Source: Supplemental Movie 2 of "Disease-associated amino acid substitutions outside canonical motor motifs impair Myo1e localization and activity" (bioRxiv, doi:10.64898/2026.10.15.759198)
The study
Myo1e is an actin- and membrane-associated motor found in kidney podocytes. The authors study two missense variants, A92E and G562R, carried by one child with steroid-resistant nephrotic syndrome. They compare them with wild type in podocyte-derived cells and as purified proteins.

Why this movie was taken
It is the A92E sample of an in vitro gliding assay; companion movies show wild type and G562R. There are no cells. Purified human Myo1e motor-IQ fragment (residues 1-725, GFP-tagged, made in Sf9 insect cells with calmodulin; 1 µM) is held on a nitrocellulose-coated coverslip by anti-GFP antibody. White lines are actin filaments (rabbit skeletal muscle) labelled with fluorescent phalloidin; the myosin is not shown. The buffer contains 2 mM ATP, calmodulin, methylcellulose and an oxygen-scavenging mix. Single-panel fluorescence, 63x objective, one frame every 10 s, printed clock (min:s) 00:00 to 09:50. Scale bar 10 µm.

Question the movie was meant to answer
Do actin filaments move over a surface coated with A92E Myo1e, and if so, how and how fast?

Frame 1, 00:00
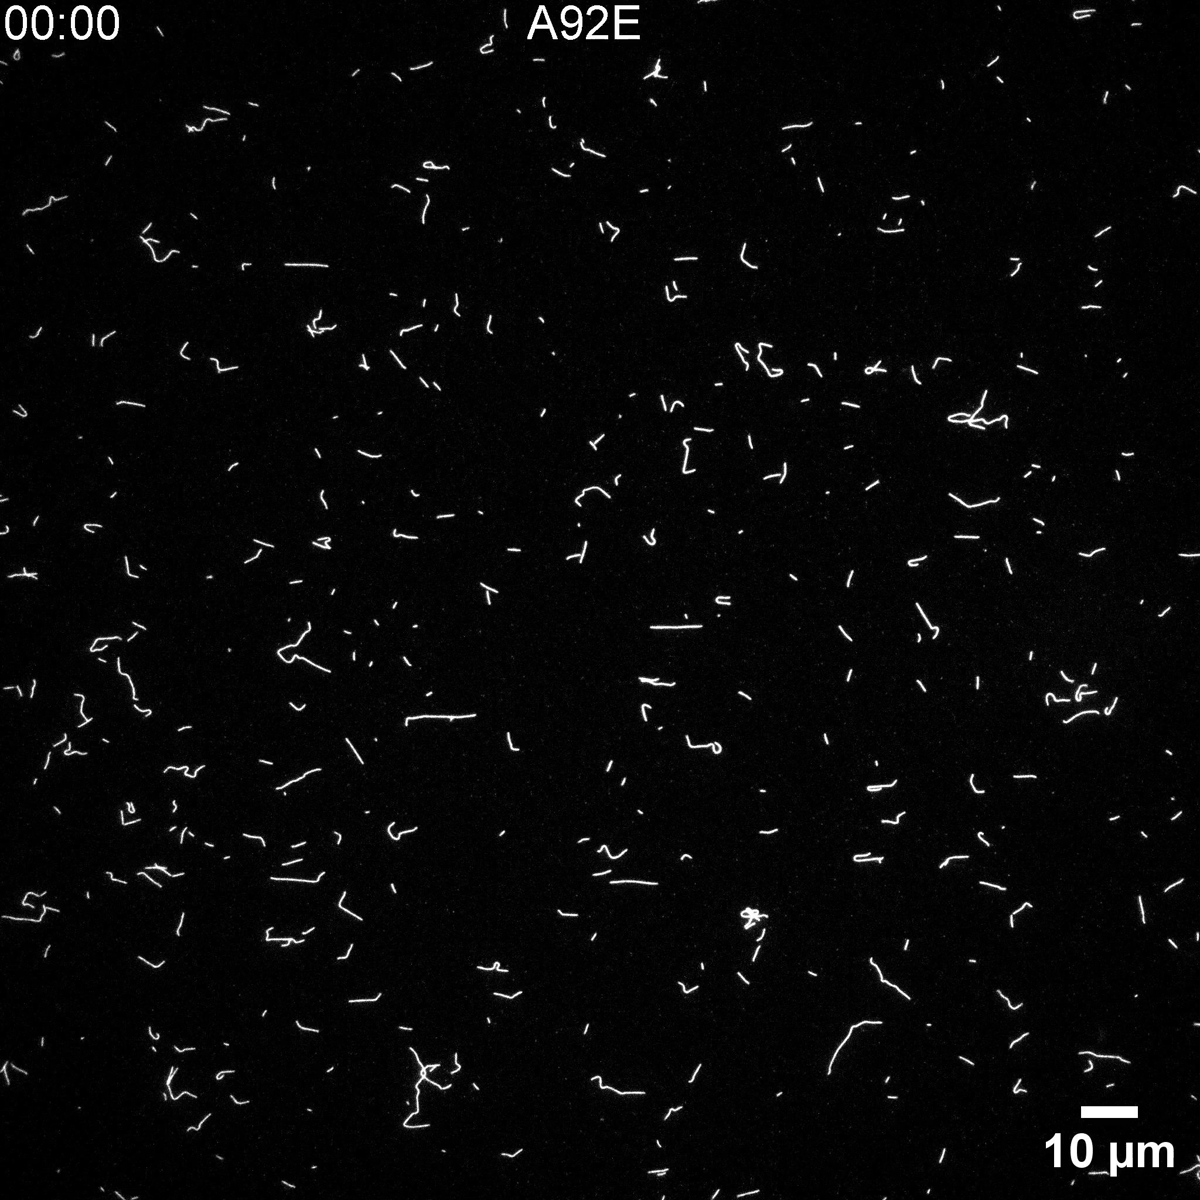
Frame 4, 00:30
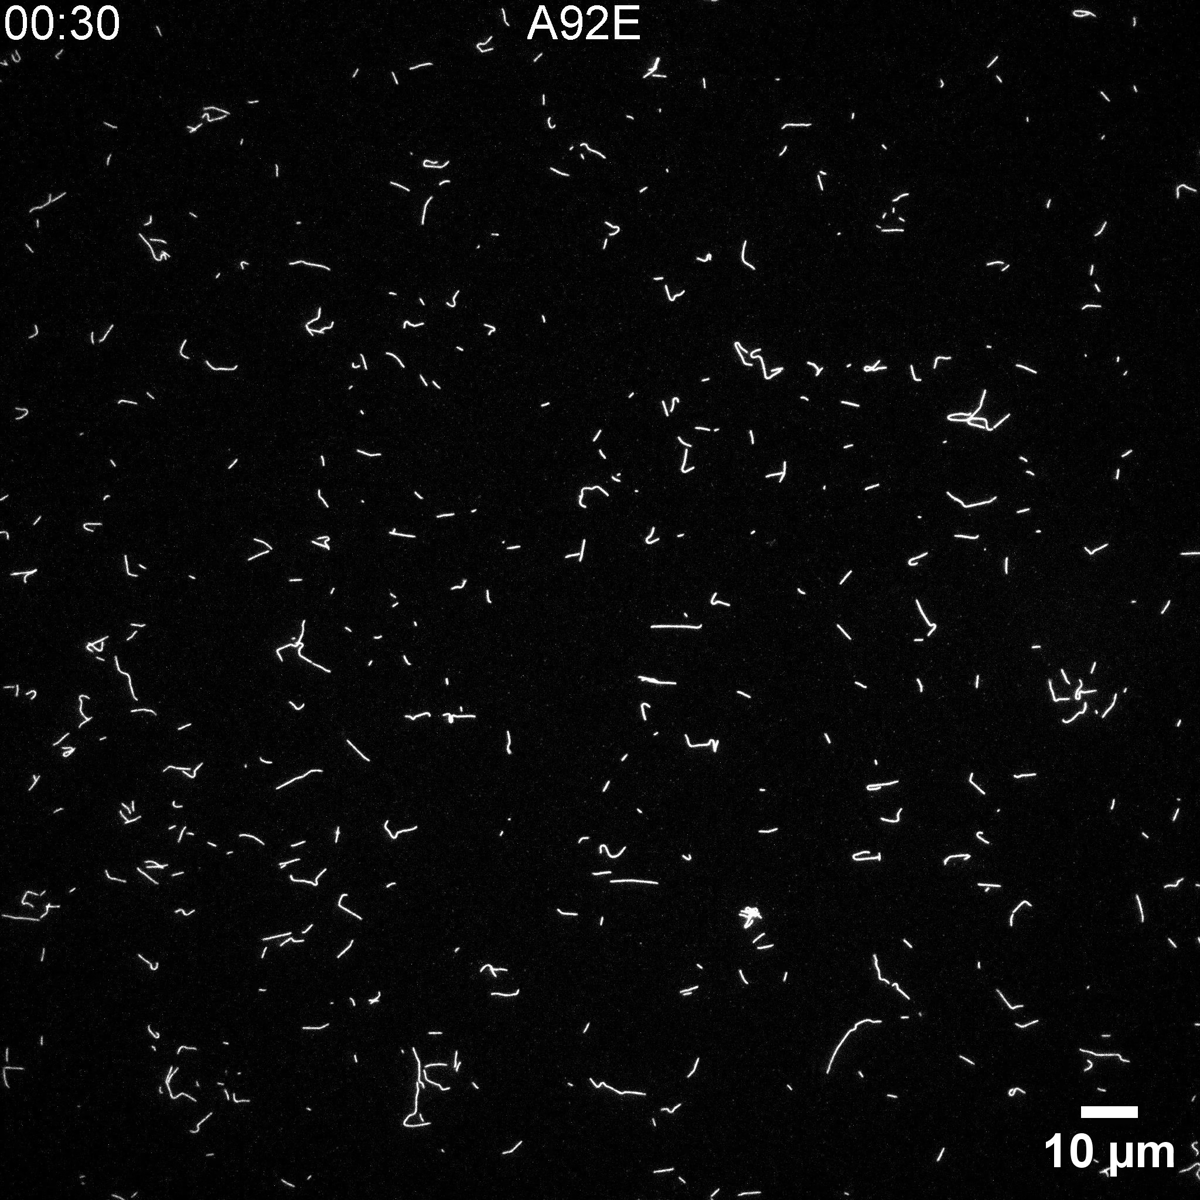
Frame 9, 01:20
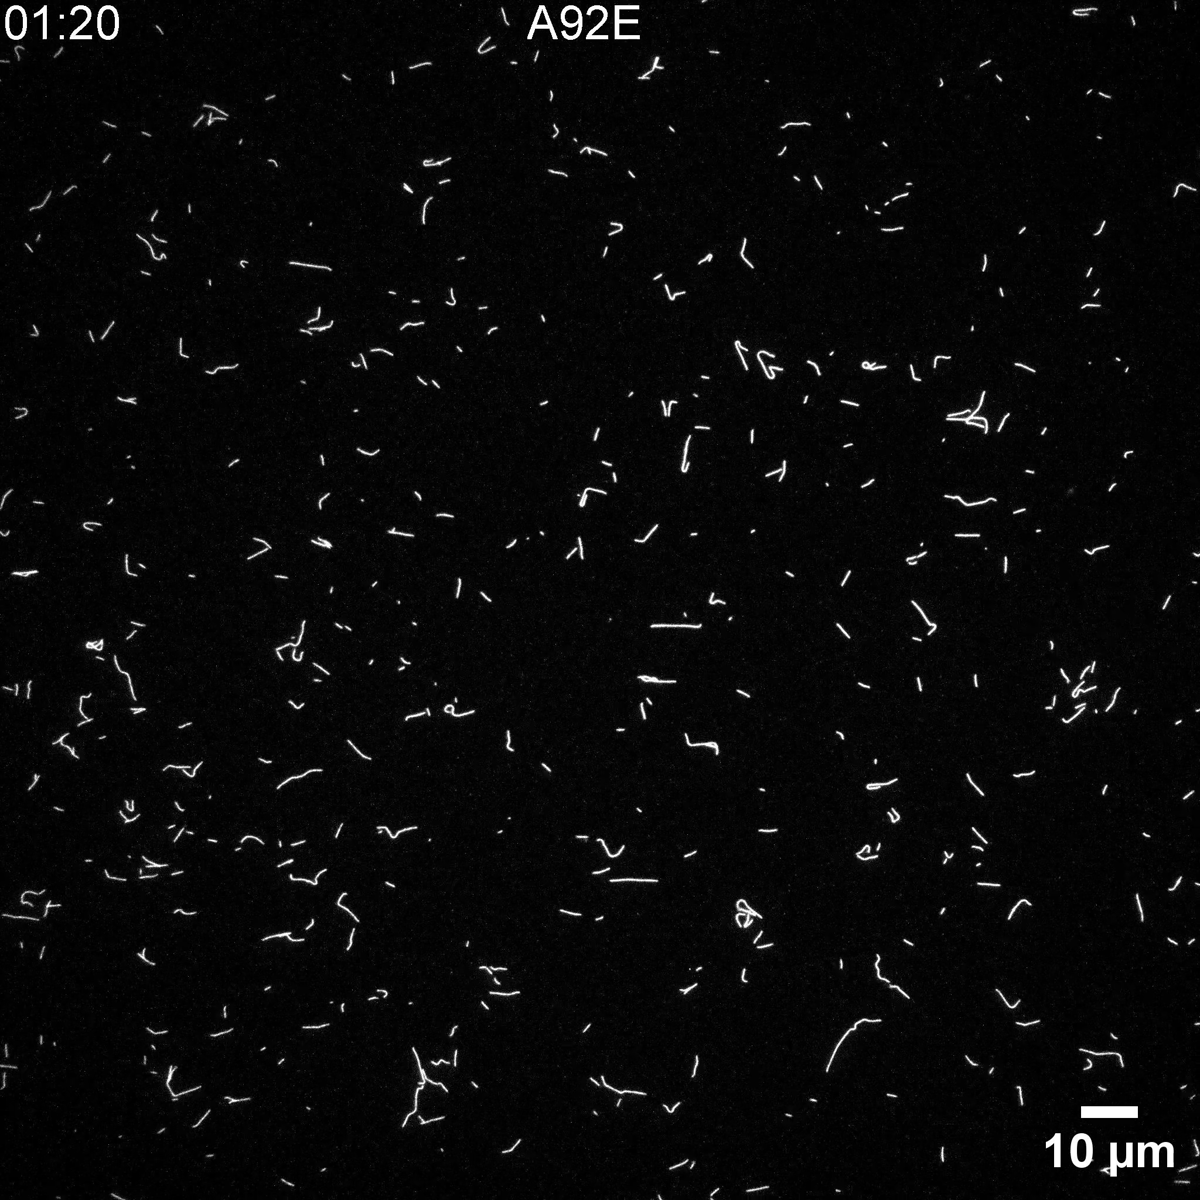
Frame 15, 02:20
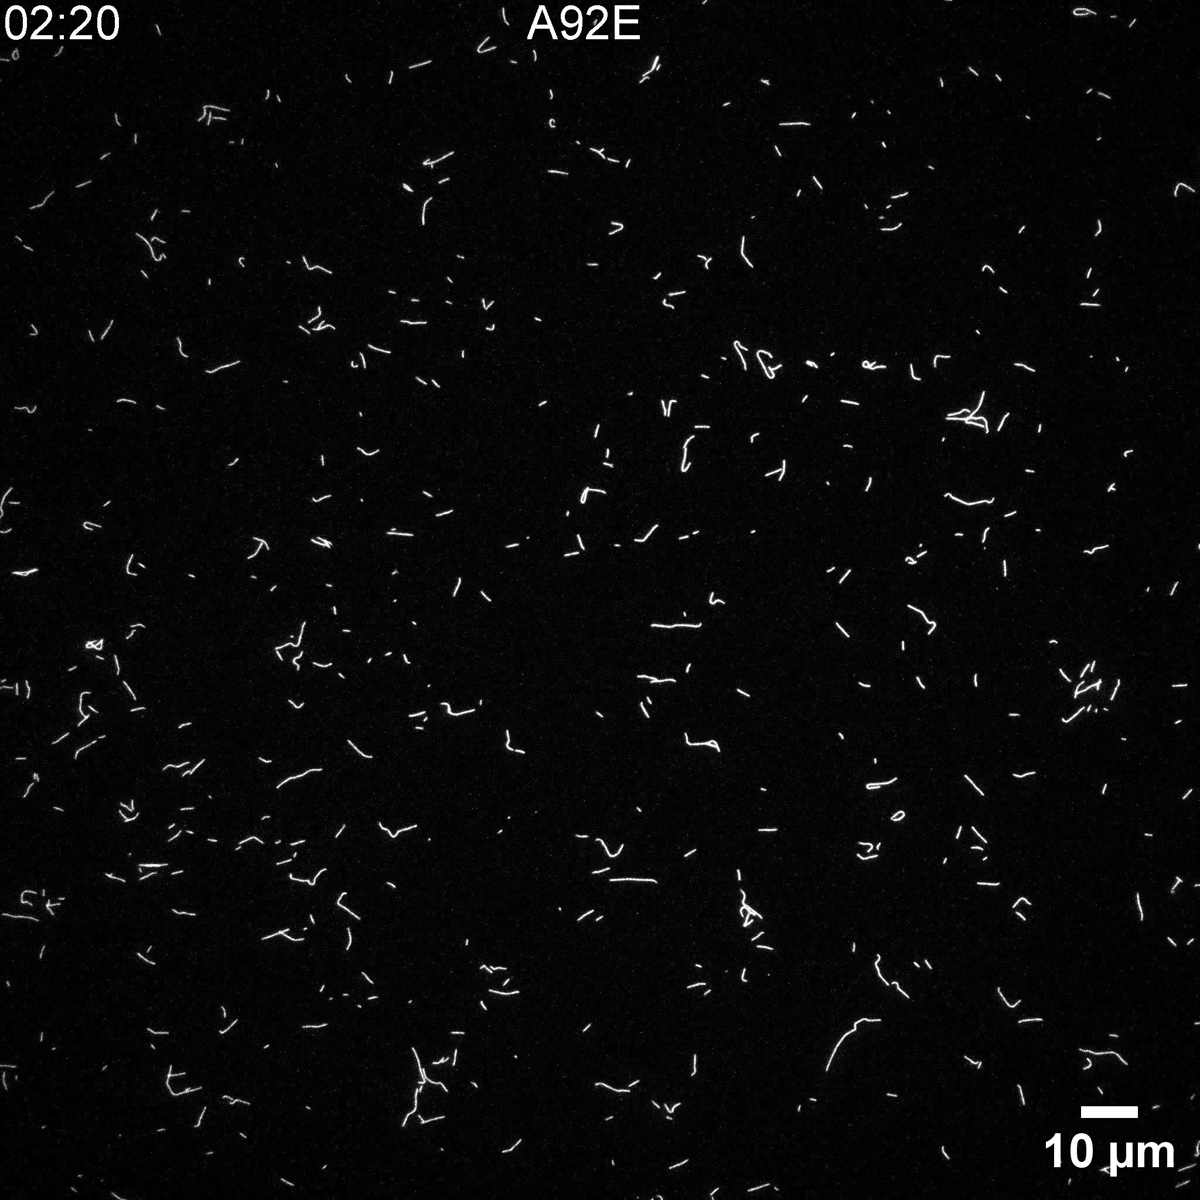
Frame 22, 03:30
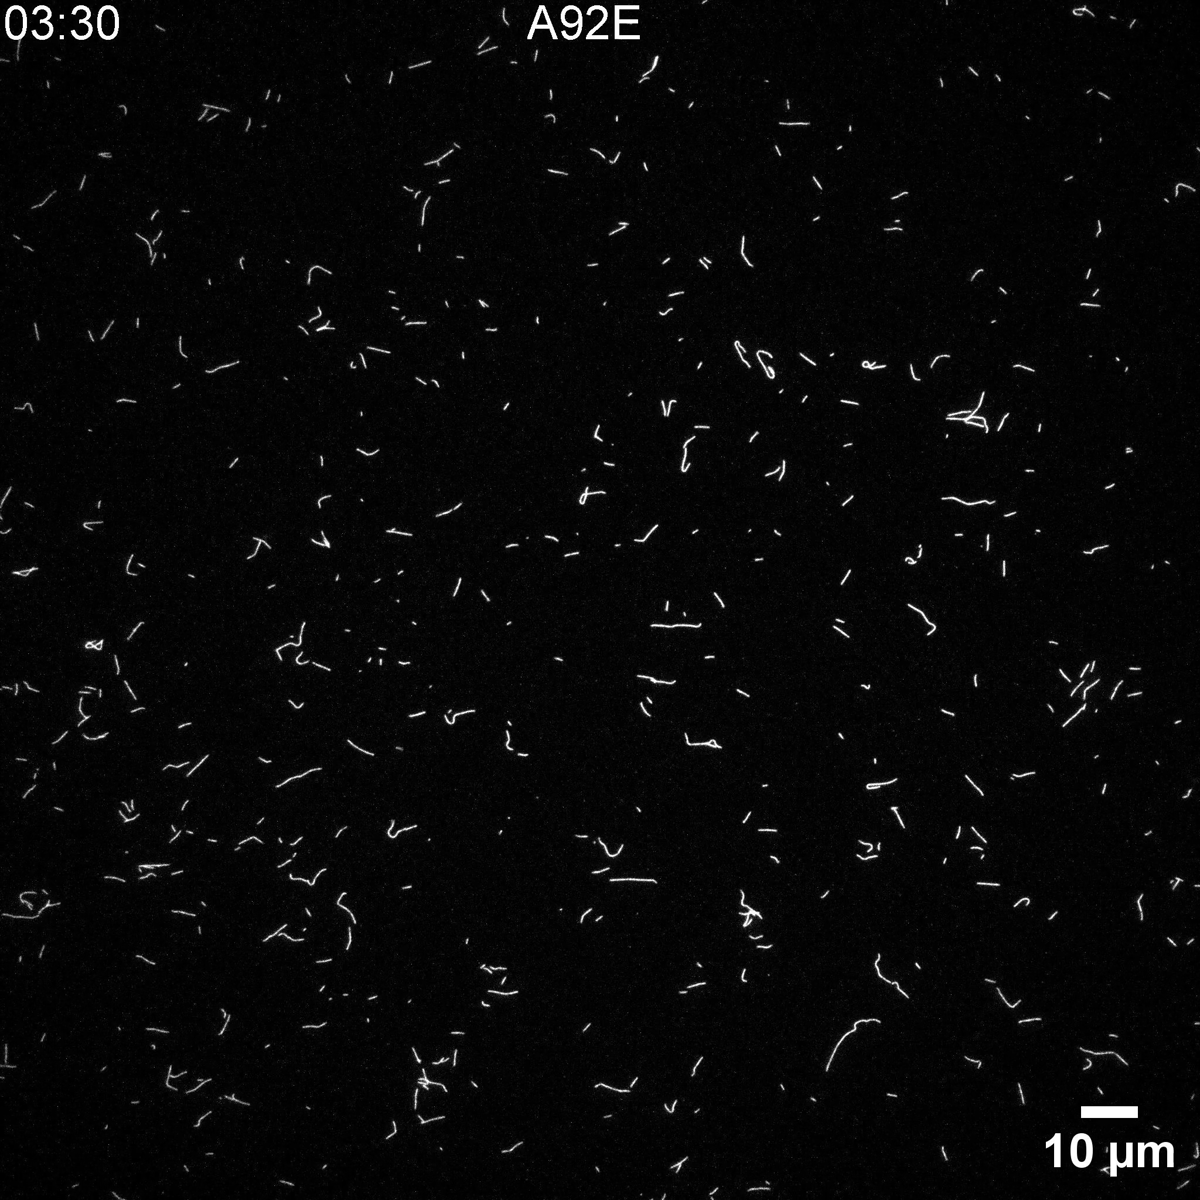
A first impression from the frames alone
Movement is nearly all-or-none: wild-type-like speed or standstill. Clear runs (02:00-03:10, 08:10-09:20) go at about 0.2 µm/s while long filaments stay under about 1 nm/s, with few steady slow gliders between. A substitution that slowed every head's release should lower the speed of the movers too. The pattern suits a mixed surface in which A92E heads that work are near normal and others hold. That would shift the disease mechanism from a slow motor toward a partly misfolded or trapped population, but it remains a guess.

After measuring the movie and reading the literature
Most A92E filaments stall; movers lack one speed
In the one movie of the A92E kidney-disease myosin most actin filaments stay put, and the minority that move show a broad spread of ten-second speeds rather than one wild-type speed, although very short stops between frames could still hide an all-or-none pattern.

Tests that would settle the mechanism (sub-second imaging, single-molecule release and stroke, active-head titration, a second A92E movie) could not be run. What follows is one A92E movie against one wild type and one G562R.

Wild-type Myo1e slides nearly everything at first; on A92E most filaments sit still while some short pieces wander. The first reader saw standstill or wild-type speed, and inferred normal heads mixed with holding ones.

The standstill is real. Over 30 s, 87-89% of A92E filaments above 1.5 um stay in place, against 21-23% in wild type and 96% in G562R. Of 27 long A92E filaments, 17 creep under 1 nm/s.

The single wild-type-like speed is not. Counting 0.8-4 um tracks whose two ends both advance, 118 of 344 A92E tracks move; only 36 of these have a median above 180 nm/s, against 330 of 396 wild-type movers. Over 60 s, 18 of 221 moving A92E windows exceed 180, against 524 of 771. Wild type has a peak at 240-300 nm/s and A92E has none. Almost no G562R steps are this fast, so noise is not the source.

Some counts support the reader. Fifty-seven of the 118 movers exceed 180 nm/s at least once. In the reader's own time windows, 60-150 and 150-280 nm/s are equally common; the slow excess lies at 20-60, where pivoting could contribute. Most importantly, a simulated mixture of two stop-and-go filament types, all running at wild-type speed, fits the step transitions, though with as many parameters as data. One type does not. So 10-s frames show a continuous range but cannot exclude brief full-speed runs.

The fast steps also look unlike wild type: many exceed its ceiling beyond chance linking and they turn and misalign more. Loose pieces drifting in methylcellulose may contribute; that is inference.

The paper plots one A92E cloud around 103 nm/s without a wild-type-like subgroup, and in the passages read gives no moving fraction. Near-normal ATPase and prior blocking of dead heads speak against mostly dead heads; the low melting point leaves surface damage open. Cardiac R712L shows the same combination through a smaller working stroke, while deliberate mixtures also give intermittent motion. Stalling by a mutant motor is therefore a known kind of result.

Verdict: standstill seen, one-speed pattern not seen at 10 s, mechanism untested.

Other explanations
1. Normal heads plus holding heads: runs at WT speed chopped by pauses shorter than a frame (about 35%). For: mixtures of two stop-and-go types plus static filaments, all at 235 nm/s, fit six step statistics (chi-square about 5; as many free parameters, so permissive); shorter filaments move more; known deliberate mixtures give intermittent runs. Against: one active type does not fit (best chi-square 17; also); steps beyond the WT ceiling are unexplained; blocking actin plus ATP was already used; bulk ATPase is near normal. The falling moving fraction (11% to 4% of steps) is not specific, since WT falls too (86% to 53%).
2. Fast steps partly thermal drift of loosely held short pieces in methylcellulose (about 50% as a contributor; can coexist with either). For: speeds over the WT ceiling, 14-15% backward turns versus 1-3%. Against: still more aligned than random (0.81-0.88 vs 0.64); G562R pieces rarely move, but may be bound tightly.
3. Mislinks or shape change make the intermediates (under 10%). Chance about 2-6 per bin against 45-137 observed, 75-400 nm/s. Requiring both ends to advance removes about a third of the steps over 40 nm/s (324 to 225) but keeps the spread. Below 60 nm/s this rival is stronger.
4. One bad surface or preparation: cannot be excluded.

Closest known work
PMC13738512 (source preprint, opened by DOI): same movie, slower gliding; average speed, no moving fraction found.
PMC7895523 (opened, passages), nearest: cardiac R712L has slow gliding, many filaments immobile at any time and near-normal ATPase, from a 4-fold smaller working stroke with normal attachment times. Different myosin; nearly all its filaments moved at some point.
PMC5524339 (opened, passages): trace non-motile G680V myosin mixed with HMM gives intermittent runs, about 2-fold faster while moving. Deliberate mixture, 0.1-s sampling.
PMC6494787 (opened, passages): removing or blocking dead heads raises the motile fraction; blocking actin does not change speed. HMM, not Myo1e.
PMC4527290 (opened, passages): FSGS mutations equivalent to T119I and A159P in yeast Myo1 lose function, and one lowers protein stability. Neither A92E nor gliding.
Liu et al. 2022 (Myo1e T119I, D388H), cited in the source, was not found by search or opened.
Left as new: only the measured stalled fraction for A92E in this one movie.

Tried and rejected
WT-like speed peak in A92E: not found by step, track or 60-s window. Drift and mislinks as the source of motion: rejected by drift correction, G562R and an unrelated-frame null. One-type stop-and-go: poor fit. My earlier conclusion that stop-and-go fails was withdrawn after the two-type model fitted. First tracker's histogram rose at its 400 nm/s link limit, so isolated shape-matched steps replaced it. Strict sustained-run filter left only 21 A92E runs, median 49 nm/s; too few to use. Frame differences unused because compression changes their noise.

